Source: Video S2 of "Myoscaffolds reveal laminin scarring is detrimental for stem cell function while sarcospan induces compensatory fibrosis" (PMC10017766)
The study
The authors strip the cells from mouse muscle cryosections on slides with detergent, leaving the extracellular matrix (a "myoscaffold"). They seed cells on it to study how healthy and dystrophic matrix and cells affect each other. The mdx mouse is a model of Duchenne muscular dystrophy.

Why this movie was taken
It is part of a live-imaging comparison of wild-type matrix, mdx regions without dense fibrotic scars (mdx NS) and mdx regions with scars. This movie shows an mdx NS region of quadriceps matrix. Green is laminin, immunolabelled with a pan-laminin antibody, marking the basement membrane that surrounded the former muscle fibres. Red is a membrane-localised RFP in living human skeletal muscle progenitor cells made from WTC-11 induced pluripotent stem cells. Single panel; spinning disc confocal, imaged from seeding at 10 min intervals; the printed clock runs from 0 to about 14.5 h. Scale bar 100 µm. A white arrow is drawn on the frames; the paper does not explain it for this movie.

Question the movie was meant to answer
How do the progenitor cells behave on unscarred dystrophic matrix over time, and does the laminin change?

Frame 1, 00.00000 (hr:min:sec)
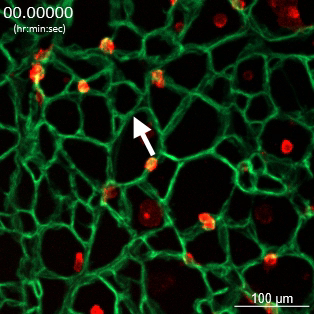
The scaffold is the basement membrane left behind after detergent removed the muscle cells. Each laminin ring is the sleeve of one former fibre, cut in cross-section, and the empty lumen is where its cytoplasm lay. In intact muscle, laminin anchors fibres through dystroglycan and α7β1 integrin, and satellite cells live between this sheet and the fibre membrane. Without dystrophin, mdx fibres repeatedly break down and regenerate. The sleeves here, ranging from roughly 20 to 90 µm across, with thickened or doubled walls in places, fit that history, though cutting angle also affects their outline.

The human progenitors have just been seeded and have barely engaged the matrix. Most are compact and rounded, about 15–20 µm across, without long protrusions. Many already sit on sleeve walls or junctions, while others lie inside lumens; the dim ones may be out of the focal plane or, where they look broad and grainy, already flattening on the lumen floor. Several wall-associated cells carry laminin signal over their bodies, which could be matrix drawn onto them, antibody binding, or simple overlap in depth.

The laminin network is largely continuous, including beside the arrow. The experiment now asks whether cells adhere, spread and migrate along these walls, and whether they remodel them. Because the laminin was antibody-labelled, the signal probably tracks mainly pre-existing matrix rather than new secretion.

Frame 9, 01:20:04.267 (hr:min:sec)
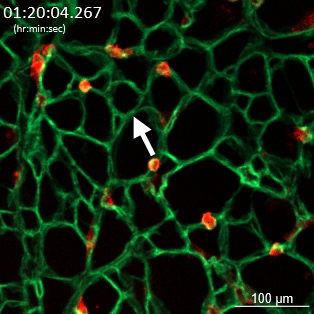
The progenitors are leaving the empty lumens, gripping the laminin walls and starting to pull on them. One lumen cell first flattened within 10 minutes from a ball into a broad, grainy disc, probably on the lumen floor, then reached the sleeve wall and gathered there. Others also moved from lumens onto walls, and several now stretch along them. This fits cells probing until they meet a more adhesive surface, probably through laminin-binding integrins, though fibre-wall topography could also guide them. A few cells stay rounded and nearly stationary, so engagement is uneven.

The matrix yields where cells attach. Below the arrow's tail, a straight wall bowed and then crumpled beside an arriving cell, and a small sleeve on the right puckered into a bright, irregular ring with almost no open lumen left. Local actomyosin traction is the likely cause; the brighter laminin is better explained by folding than by new secretion. I see no clear loss of laminin, including at the arrowhead.

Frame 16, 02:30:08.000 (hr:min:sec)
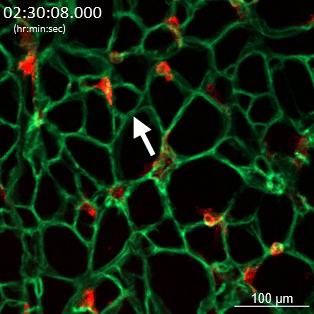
The progenitors are shifting from attachment to polarised crawling, using the laminin walls as tracks. Above the arrowhead, a rounded cell formed a wedge, moved to the next wall junction within about 40 minutes, then stretched along the wall with a trailing process behind it. A thin, spread cell followed sleeve walls through a junction at about 1 µm/min. Beside the arrow's tail, another stayed round until about 2 h, then spread quickly over a junction, suggesting adhesion built up before protrusion began. One cell near the lower right remains round.

Traction is now rearranging the scaffold. Walls beneath the spreading cell converged into a compact, meshlike knot, and laminin bunched around other attached cells. On the right, the folding passed from one sleeve to the next. Between 1:40 and 2:00 the small puckered sleeve reopened as an angular lumen, while its elongated neighbour, some 35 µm away, lost nearly all of its open lumen and became a dense, bright tangle. Beyond it, a cell was crawling down the far wall and bunching laminin at the junction, so force probably travelled through connected walls, though a hidden cell or loosened matrix could also explain this. The elongated neighbour is now the puckered sleeve. The laminin looks gathered rather than digested, and the wall at the arrowhead remains intact.

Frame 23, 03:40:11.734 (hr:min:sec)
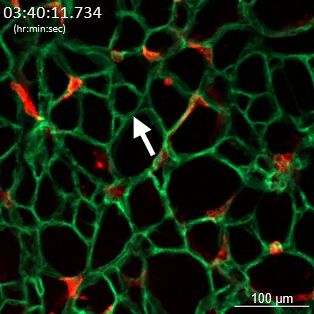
The progenitors are now migrating through cycles of probing, pulling and rear release, and the scaffold partly springs back when they let go. Above and left of the arrowhead, one cell extended along two walls at once, briefly shortened, then extended again. Its body moved to the next junction, leaving a taut tail across the open lumen that retracted within about 10 minutes. Such competing protrusions suggest adhesions pulling against each other until the rear ones fail, probably under actomyosin tension.

The small sleeve it left opened out, and the mesh near the arrow's tail loosened as a cell stretched up the adjoining wall. That gathering was therefore at least partly reversible, favouring elastic folding over digestion. The wall at the arrowhead remains intact.

On the right, a cell has reached the puckered sleeve, consistent with traction between them. A cell above the arrow crawled away from a small, static round body, possibly a fragment or dying cell. Near the lower right, one cell remains round, so activation is still uneven.

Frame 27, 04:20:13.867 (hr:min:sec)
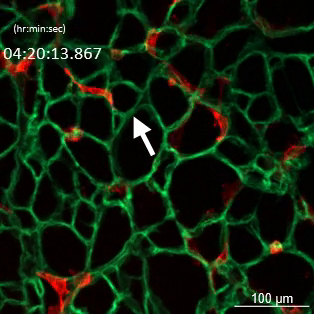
The progenitors keep crawling, and the scaffold recoils where they let go. On the left, an elongated cell had its lower end anchored in a dense bunch of laminin. That end came free within about 10 minutes, the bunch opened into separate walls and lumens, and the cell then moved up along the sleeves. The mesh at the arrow's tail also reopened once its cell had gone. Both support stored elastic tension rather than digestion. The puckered sleeve on the right loosened only partly as its cell shifted off: the tangle unpacked into a few small, angular gaps, but the original lumen did not return, so some folds may be stuck or still under load.

Above and left of the arrowhead, the cell at the junction withdrew one arm, tried several walls, then stretched out along one while keeping an arm on the wall behind. Its front advanced about 25 µm in 10 minutes, then turned the next corner toward the arrowhead, whose wall remains intact. With adhesions at both ends, the cell is extended but not yet committed. A flattened lumen cell reached a wall junction and gathered beside what is probably a second cell. The lower-right cell remains round.

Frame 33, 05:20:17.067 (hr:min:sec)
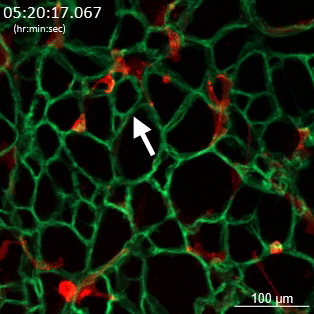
Some migrating progenitors are reversing and repolarising, and one has divided. Near the puckered sleeve, a cell rounded up by 4:30 into a ball about 20 µm across, had become two touching round bodies of about 14 µm by 5:00, and the pair had stretched out along the wall by 5:20. That sequence is mitotic rounding followed by cytokinesis and respreading, so at least this cell could complete division on the scaffold.

The cell above and left of the arrowhead reached the next junction, then withdrew within about 10 minutes, sent arms along two other walls and curled into the opposite corner, where a second cell arrived trailing a thin tail. Its advance was another probe: new front adhesions probably failed to outcompete rear tension. A contact cue is less likely, since it turned before the second cell arrived. Just below, a compact cell rounded up, then protruded up a thin wall whose laminin now looks faint, perhaps stretched, pulled out of focus or lost.

Right of the arrow, the kinked wall straightened into two strands as its cell left, again favouring elastic recoil. At lower left, another cell became a bright ball, which could mean detachment or mitotic rounding; no division is visible there. The puckered sleeve stays crumpled, and the arrowhead wall remains intact.

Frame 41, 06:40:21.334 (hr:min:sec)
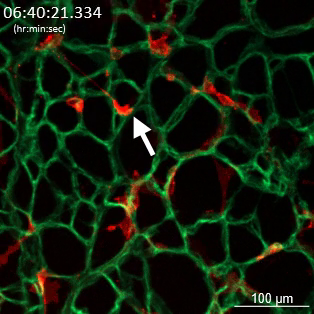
The progenitors are still switching between contraction and fast crawling, and the slowest one has finally polarised. The lower-right cell, round for over six hours, stretched along its wall within about 10 minutes. It was therefore viable and primed, probably waiting for enough adhesion or a symmetry-breaking protrusion.

Near the arrowhead, the crowded cells separated. One moved off along the upper walls; another sent a thin front down the side of the small sleeve, then pulled its body around to the arrowhead within about 20 minutes. A taut strand, nearly 100 µm long, runs back toward the cell at upper left, probably an unreleased tail, though which cell owns it is unclear. The sleeve's upper rim persists, but the cell hides the wall beneath it.

The lower-left ball became two-lobed by 5:30 and respread by 5:50. By 6:10 two elongated bodies were pulling apart, joined only by a thin thread that was gone 10 minutes later. This is probably a second division, although the cleavage itself is not resolved and neighbouring cells overlap it. The thin wall that had looked faint is traceable again below its climbing cell, arguing against loss. The puckered sleeve remains crumpled though largely cell-free, suggesting a lasting deformation.

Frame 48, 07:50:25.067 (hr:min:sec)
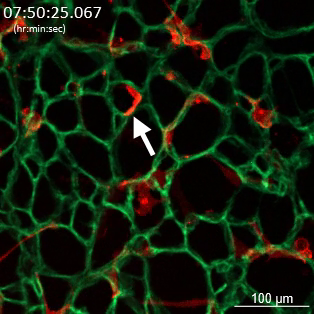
The cell at the arrowhead is now circling inside one small sleeve, showing persistent polarity on a closed track. Its body passed up the left wall, over the top and down the right, then apparently repeated the circuit. The second lap took about 30 minutes, roughly 4 µm/min for a sleeve about 40 µm across, although 10-minute sampling leaves the path between positions uncertain. The long strand followed this cell and disappeared by 07:20, supporting an unreleased tail. A later tail cut straight across the lumen before retracting, so the rear lags while the front follows the curve. Confinement and a stable front-rear axis probably sustain this circling.

The arrowhead wall reappeared intact whenever the cell moved off, so repeated passage has not visibly cut the laminin. To its right, two parallel laminin strands drew together as a cell climbed along them, probably compressed by traction. Below the arrow's tail, a cell flattened across a lumen, while the gathered walls partly opened. The puckered sleeve remains crumpled.

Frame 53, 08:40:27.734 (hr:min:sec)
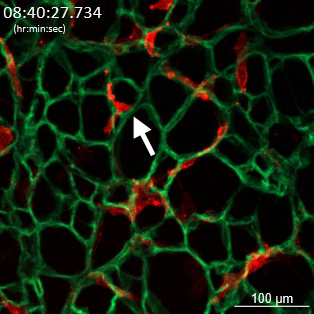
The progenitors are trading places on the same laminin tracks, and the matrix relaxes as each one leaves. The cell above and right of the arrowhead retreated to the upper junction, fanned across the lumen, then moved its attachment to the opposite wall and stretched along it. The two strands it had drawn together separated again within about 30 minutes, supporting the elastic compression suggested earlier. Another cell came down from the upper walls, reached the small static body and extended past it to the vacated junction. A bright spot persists there, so that body is probably a remnant rather than a crawling cell.

The circling cell completed another clockwise lap in about 30 minutes. By 08:40 a bright process also lies outside its sleeve, to the lower left; this may be a new branch beginning to break its closed circuit, or a second cell.

Below the arrow's tail, flattened cells contracted onto the shared junction, keeping the walls gathered. The arrowhead wall still looks continuous where visible, and the puckered sleeve remains crumpled.

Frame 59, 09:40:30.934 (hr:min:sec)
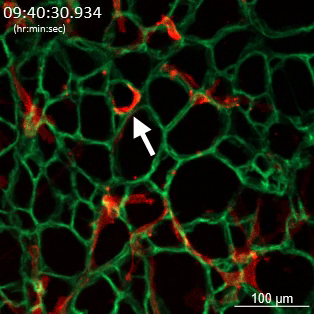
The circling cell keeps a front and rear but has switched direction. At 08:50 its body was continuous with the process outside the sleeve, which makes a branch of the same cell more likely than a second cell. The branch was gone by 09:00, and the cell then circled counterclockwise, left to bottom to right to top, at a little under 40 minutes per lap. Its failed escape probably let a new front win, though 10-minute sampling makes direction an inference from the shortest path and the trailing tail.

A second cell did much the same in the larger lumen to the right, running from the right wall along the floor and up the opposite wall to the upper junction, at nearly 3 µm/min. Curved laminin walls therefore seem to sustain persistent crawling beyond the small sleeve.

Below the arrow's tail, walls and lumens reopened as cells dispersed, while laminin bunched under a cell arriving at the left. The arrowhead wall remains continuous, so repeated laps have not visibly cut it. The puckered sleeve stays crumpled.

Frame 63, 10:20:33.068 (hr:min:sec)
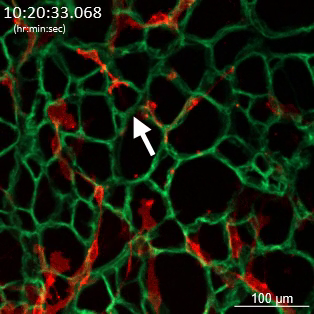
The circling cell has broken out of its closed track. At 10:00 it still hugged the sleeve's top and left wall, but a second front had crossed the upper-left junction. By 10:10 its body lay on the outside wall, with a taut tail cutting across the lumen to the arrowhead. By 10:20 most of that tail had let go and recoiled to the sleeve's upper rim, with only a faint strand left in the lumen, while the front advanced at about 2.5 µm/min. Unlike the failed branch at 08:50, this front probably gained enough adhesion to outpull the rear. The arrowhead wall remains traceable after carrying that load.

In the lumen directly right of the small sleeve, a cell from the roof ran down the left wall, while another stretched down the two-stranded right wall that this lumen shares with the larger one. They converge at the lower junction, though contact is uncertain.

Below and left of the arrow's tail, a compact cell elongated and laminin bunched beneath it reopened into walls and lumens within about 30 minutes, again fitting elastic gathering. The puckered sleeve stays crumpled, so not all deformation reverses.

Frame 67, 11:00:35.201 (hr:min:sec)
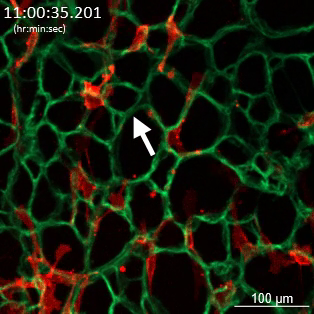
The escaping cell had not fully committed: its front and rear were still in a tug-of-war that the rear briefly seemed to win. At 10:30 it stretched almost 100 µm, from far along the upper-left wall to a broadened tip gripping the right wall of the small sleeve, above the arrowhead. That is a different anchoring point from the tail of 10:10, so the rear probably re-extended across the lumen. By 10:40 both ends had let go and the cell snapped into a wedge at the upper-left junction, as expected when actomyosin tension beats adhesion.

It then repolarised down the sleeve's left side. A broad cell crossed the neighbouring lumen to meet it, and by 11:00 the two form one compact mass, in contact or overlapping; fusion cannot be inferred. The wall beneath them tilted about 15 µm toward the pair, fitting traction.

Farther right, the converging cells are no longer separable, and one compact body has rounded the lower junction into the larger lumen. The arrowhead wall, now bare, is continuous; the puckered sleeve remains crumpled.

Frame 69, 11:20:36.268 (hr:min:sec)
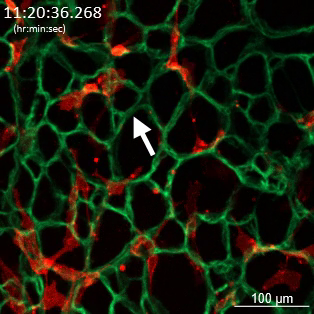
The paired cells near the arrowhead have parted, which argues against fusion. By 11:10 their mass had resolved into a rounded cell with a tail at the upper-left junction and a compact cell on the small sleeve's left side, with a dim, flattened process alongside. By 11:20 one cell bridged the junction and flattened into the next lumen, while another spread over the sleeve's corner, though which cell is which is uncertain. As the load left it, the tilted wall swung back and the neighbouring lumen rounded out, again fitting elastic recoil. Laminin now bunches under the corner cell instead.

In the larger lumen to the right, the compact cell crawled along the floor and reached toward the right wall, at nearly 2 µm/min, trailing a thin tail across the lumen. The vacated left wall shows two intact strands. Above, an elongated cell planted a foot at the junction, turned it, then extended about 40 µm down the adjoining wall.

The bare arrowhead wall remains continuous; the puckered sleeve stays crumpled.

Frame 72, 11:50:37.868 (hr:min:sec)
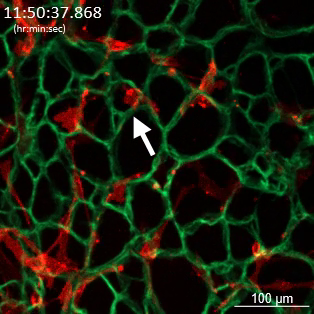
The curved laminin walls again act as tracks, but junctions offer exits. The cell on the small sleeve's upper-left corner crawled clockwise over the top and down the right side, moving its body roughly 40 µm in 30 minutes. By 11:50 a process also runs outside the sleeve, down the wall right of the arrowhead, so the cell probably has competing fronts. Its former partner flattened in the lumen to the left and stayed tethered to the walls by a narrow arm, so the two separated further.

In the larger lumen to the right, the floor cell climbed the right wall and apparently reached the upper junction, at nearly 3 µm/min. There it overlaps the elongated cell from above, so I cannot tell which owns the arm now extending up the next wall.

Below the arrow's tail, the laminin ring gathered under a cell reopened into separate walls as the cell pulled into a wedge on their right, again favouring elastic folding. The arrowhead wall remains continuous; the puckered sleeve stays crumpled.

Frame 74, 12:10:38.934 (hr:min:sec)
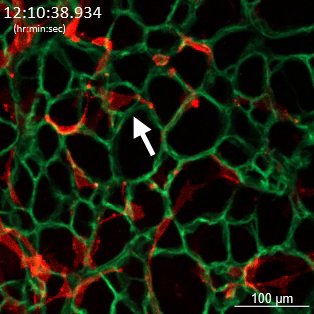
Sleeve curvature is again shaping the progenitors. Two lumens left of the small sleeve, the flattened cell pulled its broad sheet back to the lower-right corner by 12:00, then advanced nearly 30 µm along the floor in 10 minutes, becoming a crescent with a thinning, beaded tail. Wall adhesions probably outcompeted its spread sheet.

The small-sleeve cell's outside process reached the lower junction by 12:00, then shortened as its body flattened back toward the upper left. That exit failed too, probably in a tug-of-war between fronts.

At the larger lumen's upper junction, the overlapping cells parted: an elongated one climbed the next wall and turned over its top at more than 2 µm/min, leaving a compact body behind. Which cell left remains uncertain. Beside the small static body, another cell rounded into a ball nearly 20 µm across.

Below the arrow's tail, one cell crossed from one lumen to the next, trailing a thin tail. Farther down, bunched laminin straightened as its cell elongated, again fitting elastic recoil. The arrowhead wall remains continuous; the puckered sleeve stays crumpled.

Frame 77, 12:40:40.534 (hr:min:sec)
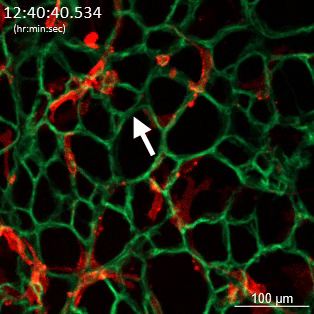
The progenitors keep circulating within sleeves, and neighbouring tracks now bring several together at one junction. Two lumens left of the small sleeve, the crescent cell continued clockwise from floor to left wall to roof, at roughly 2 µm/min. Its tail cut across the lumen, detached and shortened as the front advanced, again showing a lagging rear.

The small-sleeve cell lost its outside process by 12:20 and gathered at the upper-left junction by 12:40. A cell from above also reached there, and their boundaries blur. Laminin has bunched under this group, probably from combined traction, while the small sleeve reopened.

Above the larger lumen, the elongated cell gave up its advance. Its front had arched across the roof almost to the rounded cell beside the static body by 12:20, but by 12:30 it had let go, and the body slid back down the right wall to the starting junction by 12:40. Its compact neighbour apparently crawled down the two strands and flattened at the lower junction.

Below the arrow's tail, a long cell released its lower end within 10 minutes; the wall it had spanned stayed traceable. The bare arrowhead wall remains continuous; the puckered sleeve stays crumpled.

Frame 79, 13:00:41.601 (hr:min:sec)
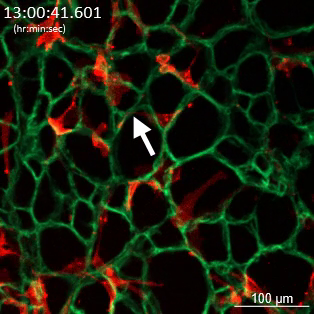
The progenitors keep patrolling the inside of the sleeves, but direction is easily reset. Two lumens left of the small sleeve, the crescent cell reversed: its body slid from the roof down the left wall to the lower-left corner at roughly 2–4 µm/min, its former leading side now a thin tail. A rival front at the old rear probably won.

In the lumen below, another cell went from left wall over the roof to the upper-right wall, about 30 µm in the last 10 minutes. Below the arrow's tail, a third abandoned the open lumen for the roof, then curved down the left wall.

The upper-left junction group parted: one cell elongated up the wall while another flattened into the small sleeve. Laminin there opened only partly, so some gathering persists. Above the larger lumen, the elongated cell rounded the corner, trailing a taut strand, and reached the static body and its rounded neighbour.

A faint process now underlies the arrowhead wall, which remains continuous; the puckered sleeve stays crumpled.

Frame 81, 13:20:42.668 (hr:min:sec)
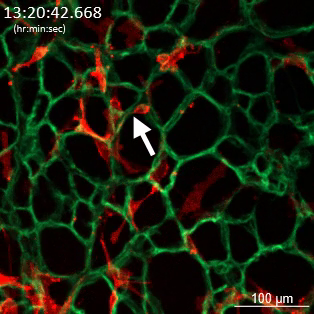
The progenitors are now crossing between neighbouring sleeves, using junctions and shared walls as bridges. The crescent cell reversed yet again: by 13:10 it had moved from the lower-left corner along the floor to the dividing wall, and by 13:20 it kept one arm up that wall while a front extended about 40 µm along the floor of the next lumen, the one beside the small sleeve. The new front probably found a fresh adhesive wall.

In the lumen right of the small sleeve, the wedge cell left the lower junction and stretched up the left wall by 13:10; by 13:20 a compact body had appeared on the arrowhead wall, where a process had lain. It probably pulled itself across, though a small-sleeve cell could also have supplied that body. The wall remains traceable on either side.

Below the arrow's tail, the roof cell gathered on the left wall, its tail cutting straight across the lumen. Above the larger lumen, another cell withdrew to the static body and its rounded neighbour, then extended up the opposite way.

The upper-left laminin bunch opened further, favouring slow recoil; the puckered sleeve stays crumpled.

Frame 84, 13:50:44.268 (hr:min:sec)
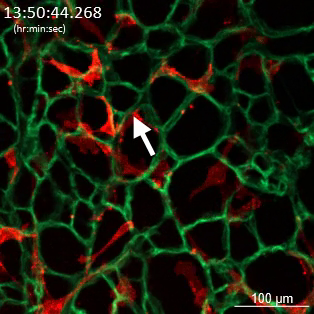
The progenitors keep switching direction at junctions, and one is again circling. Left of the small sleeve, the cell gathered on the shared floor by 13:30, then sent a front up the right wall to the roof by 13:50, at roughly 2 µm/min. Laminin at the small sleeve's corner bunched beside it, then reopened as the cell elongated, consistent with elastic recoil under traction.

The compact cell at the arrowhead spread into an arc along the wall's underside, then shrank to a thin remnant, so it probably slid into the lumen below or out of focus. The wall is still traceable, with a faint laminin fold beside it.

Above the larger lumen, a cell reversed again and reached the upper junction, keeping an arm behind. The ball beside the static body, round since about 12:00, vanished between 13:40 and 13:50, and an arm now reaches the top of the left wall below it; the ball probably respread, though the overlapping cell could own that arm. The small static body is hidden under these cells, perhaps dragged along by them.

Below the arrow's tail, the roof cell vacated its lumen, and a taut cell now spans the neighbouring one; their identities are uncertain. The puckered sleeve stays crumpled.

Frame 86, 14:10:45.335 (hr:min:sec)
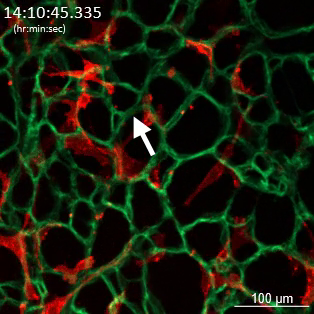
The progenitors keep circling inside the sleeves, again with the front following the curve and the rear cutting across it. In the lumen left of the small sleeve, the cell continued counterclockwise, from right wall to roof by 14:00, trailing a taut tail across to the floor. By 14:10 the tail was gone and the cell lay along the left wall, probably after its rear adhesions failed.

Above the larger lumen, another cell climbed the right wall and turned onto the roof at more than 2 µm/min. With the cells gone, the small round body is uncovered at its old position, so it is probably a remnant stuck to the matrix. In the lumen right of the small sleeve, a process on the left wall met a compact body at the arrowhead by 14:00, which then shifted right; it may come from the cell that lost its ball shape at 13:50, but the path is not resolved.

Near the puckered sleeve, a dim cell stretched straight across lumen and wall to about 130 µm, so it probably grips another depth or the substrate rather than following a wall. The arrowhead wall is bare and continuous; the puckered sleeve stays crumpled.

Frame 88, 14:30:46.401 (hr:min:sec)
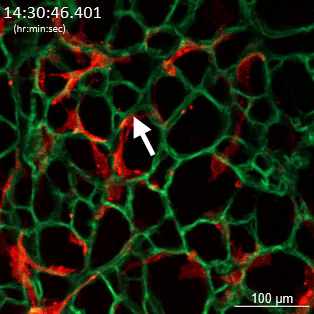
The progenitors end the movie still crawling hard, with the front following the walls and the rear catching up in jumps. Left of the small sleeve, the cell moved down the left wall and along the floor at nearly 2 µm/min, completing most of a counterclockwise circuit with a thin tail still reaching the roof. Above the larger lumen, another cell crossed the roof to the round body at about 2 µm/min. Near the puckered sleeve, the long dim cell's lower arm shortened by roughly 50 µm, mostly in the last 10 minutes, probably after its adhesions failed.

Below the arrowhead, a flattened cell gathered onto the left wall, which by 14:30 carries a continuous cell body up to the arrowhead. The compact body there had disappeared; they may have merged in projection or been one cell.

The arrowhead wall folds locally but remains traceable, and laminin bunches around a cell farther left. Over 14.5 h, the cells have mainly pulled and folded laminin, often reversibly, without clear loss; the puckered sleeve stays crumpled.

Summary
Detergent leaves muscle basement membrane as a network of laminin sleeves, and human progenitors use it as both adhesive surface and track. At seeding they were compact and rounded. By 1:20 several had moved from lumens to walls and were pulling on them; by 2:30 many crawled along walls. From about 3:40 to the end they cycled through probing, front extension, traction and abrupt rear release, often reversing at junctions. Some circled inside sleeves (6:40–10:00, 13:50–14:30), typically at 2–4 µm/min. One cell clearly divided (4:30–5:20) and a second probably did (5:10–6:20), so at least some kept cycling. Activation was uneven: one cell near the lower right polarised only around 6:40. Bright cell signal grew from about 4% to 14% of the field, through spreading, arrival and perhaps division.

The laminin bunched and tilted under attached cells and often reopened within 10–30 minutes of their leaving, which favours elastic folding under actomyosin load. On the right, a small sleeve puckered by 1:20 reopened by 2:00, just as its elongated neighbour collapsed; that neighbour loosened a little by 4:20 but never regained its lumen. Adhesion probably runs through laminin-binding integrins, but the movie labels neither integrins nor myosin.

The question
On unscarred mdx matrix the progenitors adhere, spread and remain motile for 14.5 h, mostly following sleeve walls; 2:30, 7:50, 10:20 and 14:30 show this clearly. The laminin changes mainly in shape: walls gather and relax (3:40, 4:20, 11:20), while the collapsed elongated sleeve stays crumpled from 2:00 onward. The wall at the arrowhead remains traceable, and I saw no clear local loss.

Wall brightness fell by about 18%, mostly in the first hours, without being greater where cells spent more time; the wild-type movie dims by about 23%. Photobleaching is the simplest reading, though slow uniform antibody or laminin loss cannot be excluded. So behaviour is answered clearly, laminin change only partly. One optical plane can hide thinning or displacement, and pre-labelled laminin may miss new secretion. Cells also spread and move on the wild-type matrix; whether speed or circling differs there, or near scars, needs tracking in all the movies.

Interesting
1. A progenitor circled a roughly 40 µm sleeve for about three clockwise laps of some 30–40 minutes each, then reversed after a failed side branch and made nearly two more (6:40–10:00). Curvature may sustain polarity; on ring-shaped lanes, tumour cells also alternate runs in either direction with reorientation (PMC4886529). Circling is fairly certain, direction less so. Imaging every minute on laminin-coated rings of different diameters, with and without myosin inhibition, would test this.

2. Most folds recoiled, including the first puckered sleeve, but its elongated neighbour stayed collapsed even when largely cell-free. Locally weak or torn matrix could yield plastically, although hidden cells could hold it. The lasting deformation is clear, its cause uncertain. Detergent lysis of the cells at the end, z-stacks and local stiffness mapping would separate these; a protease inhibitor would test whether degradation contributes.

3. The lower-right cell stayed round for over six hours, then polarised within about 10 minutes, while another cell divided on the same matrix. This could reflect a slow adhesion threshold, local matrix or cell state. The timing is clear, the cause a guess. Adhesion reporters, integrin-blocking antibodies and live cell-cycle reporters could distinguish them.

